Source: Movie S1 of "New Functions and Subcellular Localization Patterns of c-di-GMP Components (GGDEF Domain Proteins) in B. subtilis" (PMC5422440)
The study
The authors combine gene deletion, overexpression and fluorescence microscopy to ask which enzymes making the second messenger c-di-GMP act with the c-di-GMP receptor YdaK in production of an exopolysaccharide, and where these proteins are in the cell.

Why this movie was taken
It is part of a comparison of YdaK with c-di-GMP synthetases. Exponentially growing, otherwise wild-type B. subtilis NCIB3610 cells make YdaK, which has four predicted transmembrane helices, fused to the yellow fluorescent protein mV-YFP (probably strain NCIB3610-PB57, xylose promoter at amyE, about 45 min after 0.1% xylose). Cells lie under an agarose pad. Single greyscale panel; bright signal is YFP, excited continuously at 515 nm, so bleaching is possible. The first frame looks saturated; whether this is display scaling is not stated. Frames are 100 ms apart, played at 15 fps; 200 frames. Scale bar 2 µm.

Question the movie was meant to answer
Where in the cell is the YdaK fusion, and does its position change over time?

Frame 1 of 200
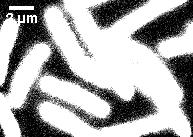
Rod-shaped *B. subtilis* cells, crowded and partly touching, are making the YdaK fusion, and every cell in view carries strong signal. From other work, diguanylate cyclases (GGDEF-domain enzymes) make c-di-GMP from two GTP molecules and a phosphodiesterase breaks it down. YdaK has a degenerate GGDEF domain that binds c-di-GMP instead of making it, and probably passes that signal to the membrane machinery encoded by its neighbouring *yda* genes, which produces an exopolysaccharide. Its four predicted helices should anchor it in the plasma membrane, with the GGDEF domain in the cytoplasm within reach of the diffusible messenger.

The experiment asks whether YdaK spreads around the membrane or gathers into assemblies, for instance at poles or septa, and whether those stay put. Sampling every 100 ms should separate fast membrane diffusion from slow or anchored clusters.

At this moment the cells have accumulated the fusion from the xylose promoter, probably above native levels. Saturation fills whole cells evenly and merges neighbours, so membrane, cytoplasm, septa and any foci cannot be told apart, and the uniform look is not evidence that YdaK is cytoplasmic. Some of the light may also be autofluorescence. If bleaching lowers the signal, the underlying distribution may emerge.

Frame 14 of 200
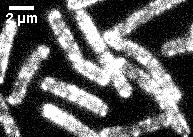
The YdaK fusion is beginning to look unevenly distributed: as signal falls within 1.3 s, brighter patches emerge along the rods and at several poles. The well-separated cell near the centre has a bright pole and a mid-cell patch, the latter visible over the last 200 ms or so. This fits YdaK concentrating in membrane zones, but a continuous membrane outline is not resolved, and pixel noise and remaining saturation still blur the pattern. Such brief persistence does not show anchoring, since a membrane protein typically diffuses only a few tenths of a micrometre in that time.

All the cells dim together without moving, far faster than proteolysis or growth could dilute the fusion, so YFP is probably bleaching while YdaK itself remains. The patches were therefore probably present but hidden by saturation, rather than newly assembled. Some cells stay near saturation while others turn grey, probably because they made different amounts of fusion, although focus or overlap could contribute.

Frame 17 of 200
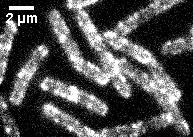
YdaK now appears concentrated in discrete membrane zones in many cells. In the well-separated central cell, the mid-cell patch and one bright pole hold their places for another 300 ms while the signal around them falls. Side patches on the isolated cell to its left and on the long bent cell persist for 200–300 ms, whereas much of the finer speckle changes from frame to frame and is probably noise. The long cell's free pole fades to grey, so not every bright pole marks an accumulation.

Cells that were still near saturation, including the one beneath the central cell, now become patchy too, without moving. This strengthens the view that bleaching is exposing an existing pattern. The mid-cell patch could be YdaK clustered with its partners or doubled membrane at a forming septum, but it is broad and no thin crossband is resolved. In other work, mobile four-helix proteins in the B. subtilis membrane diffuse at about 0.2–0.5 µm²/s at 23 °C (PMC6120080). At that rate a patch about 1 µm wide would blur within roughly half a second, so a few hundred milliseconds of persistence does not yet test anchoring.

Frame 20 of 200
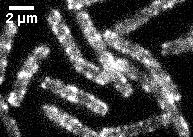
YdaK at the central cell's mid-cell now resolves into two accumulations on opposite flanks, visible in the last two frames as the signal between them falls. This fits YdaK in the membrane, as a ring or band seen in section or as two separate clusters. A completed septum, with membrane right across the cell, is less likely, although noise could hide a crossband. The zone has kept its place for about 0.8 s, slightly longer than free diffusion would probably preserve it, although exchange of molecules within the zone is not excluded.

Other sites are less steady. The isolated left cell keeps its flank patch, while its lower pole brightens over three successive frames against the general bleaching. That suggests fusion molecules moving locally into the pole or into focus, because new synthesis would be too slow. The central cell's bright pole weakens, and spots at two poles near the upper right last about 200 ms before fading. YdaK may therefore combine longer-lived zones with mobile molecules, but bleaching and noise could explain some of these losses.

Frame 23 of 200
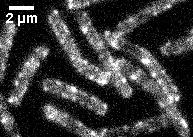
YdaK now stands out as compact foci, about 0.3–0.5 µm across, against a dimmer cell body. One on the long bent cell's flank sharpens and holds its place over the last 200 ms, as do one in the cell beside it within the crowded cluster and one along the cell above. A faint spot already lay near each of the first two sites, so bleaching of the surroundings could be unmasking them, but they also brighten while the cells dim. That suggests YdaK joining small membrane clusters or coming into focus; noise could contribute.

The long cell loses signal between its upper pole and flank focus within about 200 ms, perhaps as molecules bleach or diffuse away.

At the central mid-cell, one flank focus persists while the opposite one fades, which favours separate clusters over the ring suggested earlier. The isolated left cell's lower pole also weakens again, so its brightening may have been fluctuation rather than lasting recruitment.

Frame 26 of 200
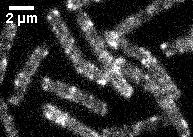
YdaK now separates into sites that keep their signal and sites that lose it within a few hundred milliseconds. The central cell's mid-cell flank focus, compact for about 0.7 s, stays put while dimming. Focal signal also persists for 300 ms at the lower pole of the curved cell above it and at the end of a neighbouring cell in the cluster. A freely diffusing membrane protein would probably spread from so small a spot in less than about half a second, so these YdaK molecules are likely confined by partners or self-assembly, though exchange within the cluster could continue.

Elsewhere, two compact foci in the crowded cells to the right vanish within 100 ms, too briefly for stable clusters. In the cell above the curved one, a second spot appears about 0.5 µm along the rod, then the original fades, suggesting movement or bleaching of one group.

The isolated left cell's lower pole stayed bright for 200 ms before dropping sharply, so I called its decline too early.

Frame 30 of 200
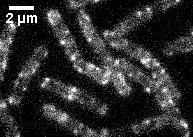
YdaK is occupying several membrane sites that last at least 400 ms, while other accumulations dissolve abruptly. The curved cell above the central cell keeps two sites on opposite flanks near its lower end, and the upper right side of the cluster retains its focus too. Because these sites outlast the local flicker while bleaching continues, YdaK is probably held there by partners or by self-association.

The curved cell's lower-pole focus stays compact until frame 29, about 0.6 s in all, then weakens and broadens within 100 ms. The adjacent rod's end in the cluster first brightens for 200 ms, then drops just as fast. These bouts suggest molecules joining and leaving a polar site, although focus shifts or bleaching of a few emitters could look similar.

In the central cell, the second mid-cell flank regains signal, twice within 300 ms. That weakens my earlier preference for separate clusters: an unevenly filled ring or band remains possible.

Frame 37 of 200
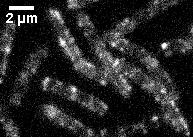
YdaK returns as a compact focus to the pole of the cell at the right edge, while several established sites lose signal. This polar site was already lit at frames 18–21 and 26–27, was dark at 30–31, came back at 32, and between 35 and 37 brightens by about two thirds as the rest of its cell dims slightly. Bleaching cannot produce that. Diffusing YdaK may be captured at a lasting polar site, an existing assembly may be entering focus, or anchored YFP may be leaving a dark state; synthesis would be too slow.

The central cell's mid-cell zone stays put, but the flank facing the curved cell remains compact while the opposite one fades after frame 33. This unequal retention fits a patchy band or separate clusters with some stable YdaK.

The focus on the cluster's upper right side holds until frame 35, then fades and broadens, and the isolated left cell's flank spot disappears after about 400 ms. The curved cell's lower end regains two foci at frame 31, which fade by frame 36, so its earlier loss was not final. Release, movement or bleaching could explain these losses.

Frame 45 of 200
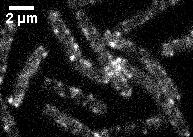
YdaK sites keep turning over, and some of the brightening now spans more than a single cluster. In the curved cell, the old flank focus holds through frame 40 and then fades. Two foci on opposite flanks farther down the rod, about 1 µm apart, stay put from frame 41 or 42 to 45. Their fixed positions suggest locally confined YdaK. They could be two clusters or an oblique band, but no signal bridges them. The polar focus of the right-edge cell also keeps its place until frame 44, about 1.3 s since it returned, and is then lost within 200 ms. That is far longer than a freely diffusing molecule would stay in so small a spot, so this YdaK is probably held there.

The isolated left cell regains a two-spot lower pole by frame 40, and its whole body is about 70% brighter at frame 45 than at 37, while the central cell dims around its mid-cell zone. A broad region of the crowded cluster also brightens within 200 ms. Redistribution within a cell cannot easily raise its total signal, so local focus shifts or YFP molecules returning from a reversible dark state are more likely. That weakens my earlier use of brightening as evidence for recruitment.

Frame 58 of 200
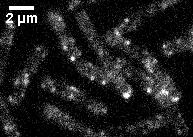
YdaK is returning to some of the same membrane sites rather than only appearing at random places. In the curved cell, the lower of the two flank foci stays bright to frame 47, drops for about 200 ms, is back at 50–53, weakens at 54–56 and is bright again at 57–58 in almost the same place. It sits beside the bend, where signal along the rod dips by about a quarter, so this is probably where two sister cells meet end to end and YdaK may be gathering at their junction. The neighbouring cell's free pole in the cluster also recurs, with two spots at frame 47, little focal signal at 51–54, and a bright focus at 56–58. A lasting site could recapture mobile YdaK, or immobile YFP could blink; with so much bleached, few emitters may dominate each spot.

The cluster's broad bright area narrows to a band at frame 47, then breaks up. At nearly 2 µm it is too long for one septum, so it probably spans adjoining cells.

The central cell's mid-cell zone is not held quite continuously: signal is nearly even along the rod at frames 47–48, but by 50 the zone is again about 1.8 times as bright as the rest, and at 58 about twice.

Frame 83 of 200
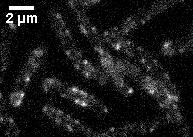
YdaK keeps reappearing at a limited set of membrane sites over these 2.5 s, which strengthens the case for favoured locations. The curved cell's lower-end focus is bright at frames 58, 62 and 66, missing at 71 and back in almost the same place by 75. The focus beside that cell's bend, its probable junction with a sister cell, recurs at 70–72 and 77–80, then is gone by 83. The neighbouring cell's free pole also brightens repeatedly, and a focus on the isolated left cell's flank, just above its lower pole, holds still from frame 78. Lasting platforms could capture mobile YdaK again and again, but blinking by anchored YFP would look the same. No focus can be followed travelling between sites.

In the central cell, the mid-cell zone reaches about 3.5 times the brightness of the rest of the rod at frame 60, mostly on the flank facing the curved cell, is lost at 64–65 and then returns. At 83, YdaK lies in two streaks about 1 µm long on opposite flanks, with a dimmer interior. This is the clearest sign yet of lateral-membrane localization. The streaks reach from mid-cell toward the lower pole, so a narrow division ring alone cannot explain them, though one could still lie within the zone.

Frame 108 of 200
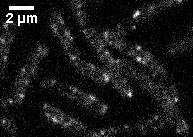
YdaK now shows its longest-held foci while other zones keep flickering. On the isolated left cell, a flank focus just above the lower pole stays within about 0.1 µm from frame 78 to 95, about 1.8 s. On the cluster cell's free pole, focal signal shifts between sides of the cap about 0.6 µm apart, and then a focus sits on one side from 92 to 101. A freely diffusing membrane protein would leave spots this small within about 0.1–0.2 s, so these YdaK molecules are probably anchored or bound, and the shifts fit several fixed sites in the cap taking turns to fluoresce. The curved cell's lower end also has a focus at frame 104 on the other side of the pole from the signal at 108.

In the right-hand cell of the cluster, foci on opposite flanks recur at similar places through frames 91–104, then signal appears 0.5–1 µm along the rod at 108. Whether YdaK travelled there or other molecules lit up is unresolved.

The central cell's two long streaks are gone by frame 91, so I should not treat them as stable domains. Its mid-cell zone, however, returns at 93 and again at 100–106, at about twice the brightness of the rest of the rod, with weaker scatter toward the lower pole. Bound YdaK that bleaches, blinks or is replaced could produce this pattern.

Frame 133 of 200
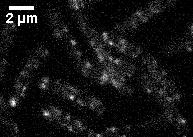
YdaK holds a strong mid-cell zone in the central cell for most of these 2.5 s, while the polar caps light up only in bouts. From frame 110 to 126 the zone is about two to nearly three times as bright as the rest of the rod, often as two foci on opposite flanks about 0.6 µm apart. It falls almost level with the rod at 128, looks diffuse at 129, and a compact focus is back by 133. A band that lasts over 1.5 s while its individual foci change suggests many YdaK molecules at a lasting site, probably a patchy ring seen in section or paired lateral assemblies, but no crossband shows.

The central cell's lower pole carries signal at frames 114–117 and its upper pole lights up at 122–125, fades at 129 and has two spots at 133. Both poles can therefore host YdaK. No focus is seen crossing the rod, so this is not evidence of pole-to-pole travel.

The curved cell's lower end holds a focus from 111 to 115 while the adjacent cluster cell's free pole is mostly weak; at 129 only the first is bright, and one frame later both are. Such partly independent timing is hard to explain by one field-wide focus shift and fits local capture and release, or blinking of a few emitters.

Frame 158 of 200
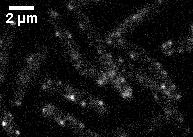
YdaK goes on occupying the same few zones, most clearly at the central cell's mid-cell. The focus there at frame 133 becomes a diffuse patch by 141, and from 142 to 152 the zone is about two to three times as bright as the rest of the rod. It resolves into two foci directly across the rod at 150, blurs at 154, and is compact again at 158 within about 0.1 µm of its old position. The opposed pair, about 0.6 µm apart, supports a patchy mid-cell band, perhaps at a division site, though no crossband shows and two lateral clusters remain possible.

The right-edge cell's pole carries a strong focus at 148–150 and again at 153–156 in the same place, then signal outlines the rounded cap around a dimmer centre at 158. That fits YdaK in the polar membrane.

Other sites come and go: the isolated left cell's lower pole dims after frame 133, returns at 142–144 and lapses again until 156, and the curved cell's lower end is diffuse at 145–150. Recapture and blinking still cannot be separated. Overall signal barely falls, so the turnover is not simply bleaching.

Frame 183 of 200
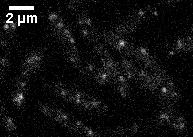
YdaK now differs between favoured zones: some hold or refill while others stay nearly empty. The most persistent focus lies on the curved cell's flank, above the bend, where it stays within about 0.1 µm from frame 166 to 173, about 0.8 s. The curved cell's lower end regains a focus at 165–166 and 171–174 and only weak signal by 183, whereas the neighbouring cluster cell's free pole, very bright at 159–160, fades by 166 and stays weak through 183. The isolated left cell's lower pole recurs at several times and is bright again at 183. No focus can be followed between sites.

In the central cell, the brightest focus at 162 lies about 1 µm along the rod from mid-cell, where a spot already lay at 158. The mid-cell zone is back at 164–165, is nearly level with the rest of the rod at 166–168 and 172–174, and returns at 175–177; by 178–179 signal runs as a streak from mid-cell along the flank. Several lateral sites are therefore active, and the mid-cell zone is the one that keeps returning.

Bodies dim across much of the field at 166–171, then partly recover, so focus or illumination may contribute, and the compact foci stand out because the bodies fade. Differences between poles still suggest local control, by transient capture of mobile YdaK or blinking of a few remaining YFPs.

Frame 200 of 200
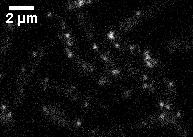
YdaK ends the movie flickering among membrane sites, with the central cell's mid-cell zone still the preferred address until the last frames. That cell's lower pole is lit at 186–188, then its mid-cell zone carries signal from 189, reaching about 3.5 times the brightness of the dim rod at 196 and shifting by only a few tenths of a micrometre, before losing its compact focus by 200. In the right-hand cell of the cluster, diffuse flank signal builds from 191 and becomes a patchy streak about 1 µm long by 200, probably several assemblies side by side. The isolated left cell shows spots strung along its rod at 191, an upper-pole focus at 194–198 and little focal signal at 200.

The cluster cell's free pole regains a spot at 197–199, so its earlier emptiness was a lapse, not lasting exclusion.

Overall, most foci last only one or two frames, but a few sites at poles, flanks and mid-cell hold a focus for about 1–2 s or are revisited over many seconds. YdaK held at a limited set of membrane sites is plausible, but blinking, bleaching, focus changes and probable overexpression leave the mechanism open, and c-di-GMP binding was not tested here.

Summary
From other work, YdaK binds c-di-GMP and is needed for a putative exopolysaccharide; with YdaM and YdaN it forms static clusters, mostly at poles, and cells natively carry only about 12 copies (PMC7064775), so these induced cells are probably well above that. At 0 s, saturation hid the distribution. By 1.3–2.2 s, as YFP probably bleached, patches and then foci about 0.3–0.5 µm across appeared at poles, flanks and mid-cell. Most later foci lasted only one or two frames, but a few stayed in place for about 1–1.8 s: the central cell's mid-cell (frames 28–45), the right-edge cell's pole (32–44), the left cell's flank (78–95) and the cluster cell's free pole (92–101). The central cell's mid-cell zone was the strongest favoured site, averaging nearly twice the brightness of the rest of the rod after 3 s and returning after every lapse. The cells stayed in place throughout. The simplest model is YdaK bound at a limited set of membrane sites, with flicker from blinking, bleaching or exchange.

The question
The movie answers this largely for location. YdaK forms foci at poles, along the sides and at mid-cell (frames 23, 45, 108, 150). Opposed flank signals (83, 150), an outlined polar cap (158) and averages over many frames, in which flanks and caps are brighter than the cell axis, support membrane localization. Frame 1 is uninformative, and no septum is directly resolved.

For movement, the answer is partial. The pattern changes within hundreds of milliseconds, yet the favoured zones keep their positions for many seconds. Mobile four-helix membrane proteins of this species diffuse at about 0.2–0.5 µm²/s at 23 °C (PMC6120080) and would leave spots this small within about 0.1–0.2 s, so foci lasting a second are probably held. No focus could be followed between sites. The companion movies of the synthetase fusions also flicker between frames, so flicker alone is not special to YdaK.

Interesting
1. A lasting mid-cell zone. In the central cell, foci on opposite flanks about 0.6 µm apart occupied mid-cell from about frame 13 to 199, with gaps of only a few frames at a time. YdaK may gather at a future division site, as a patchy ring or as paired assemblies. I am confident of the zone, less so of its cause. Imaging YdaK with FtsZ and a membrane dye would test it.

2. A focus at a probable cell junction. The curved cell's bend carried a recurring focus (frames 42–47, 50–53, 57–60, 77–80) beside a dip in signal, as if two sister cells meet there. New poles may inherit YdaK from the division site. Confidence is moderate for the recurrence and low for the junction; a membrane stain would settle it.

3. Held sites and independent poles. Some foci stayed put for over a second, and different poles lit up with no shared timing. Poles may differ in partners or lipids, but blinking of a few anchored YFPs could look the same. Confidence is moderate for holding and low for its cause. Single-molecule tracking at native level, fixed-cell blinking controls, and a YdaK mutant unable to bind c-di-GMP would separate these.

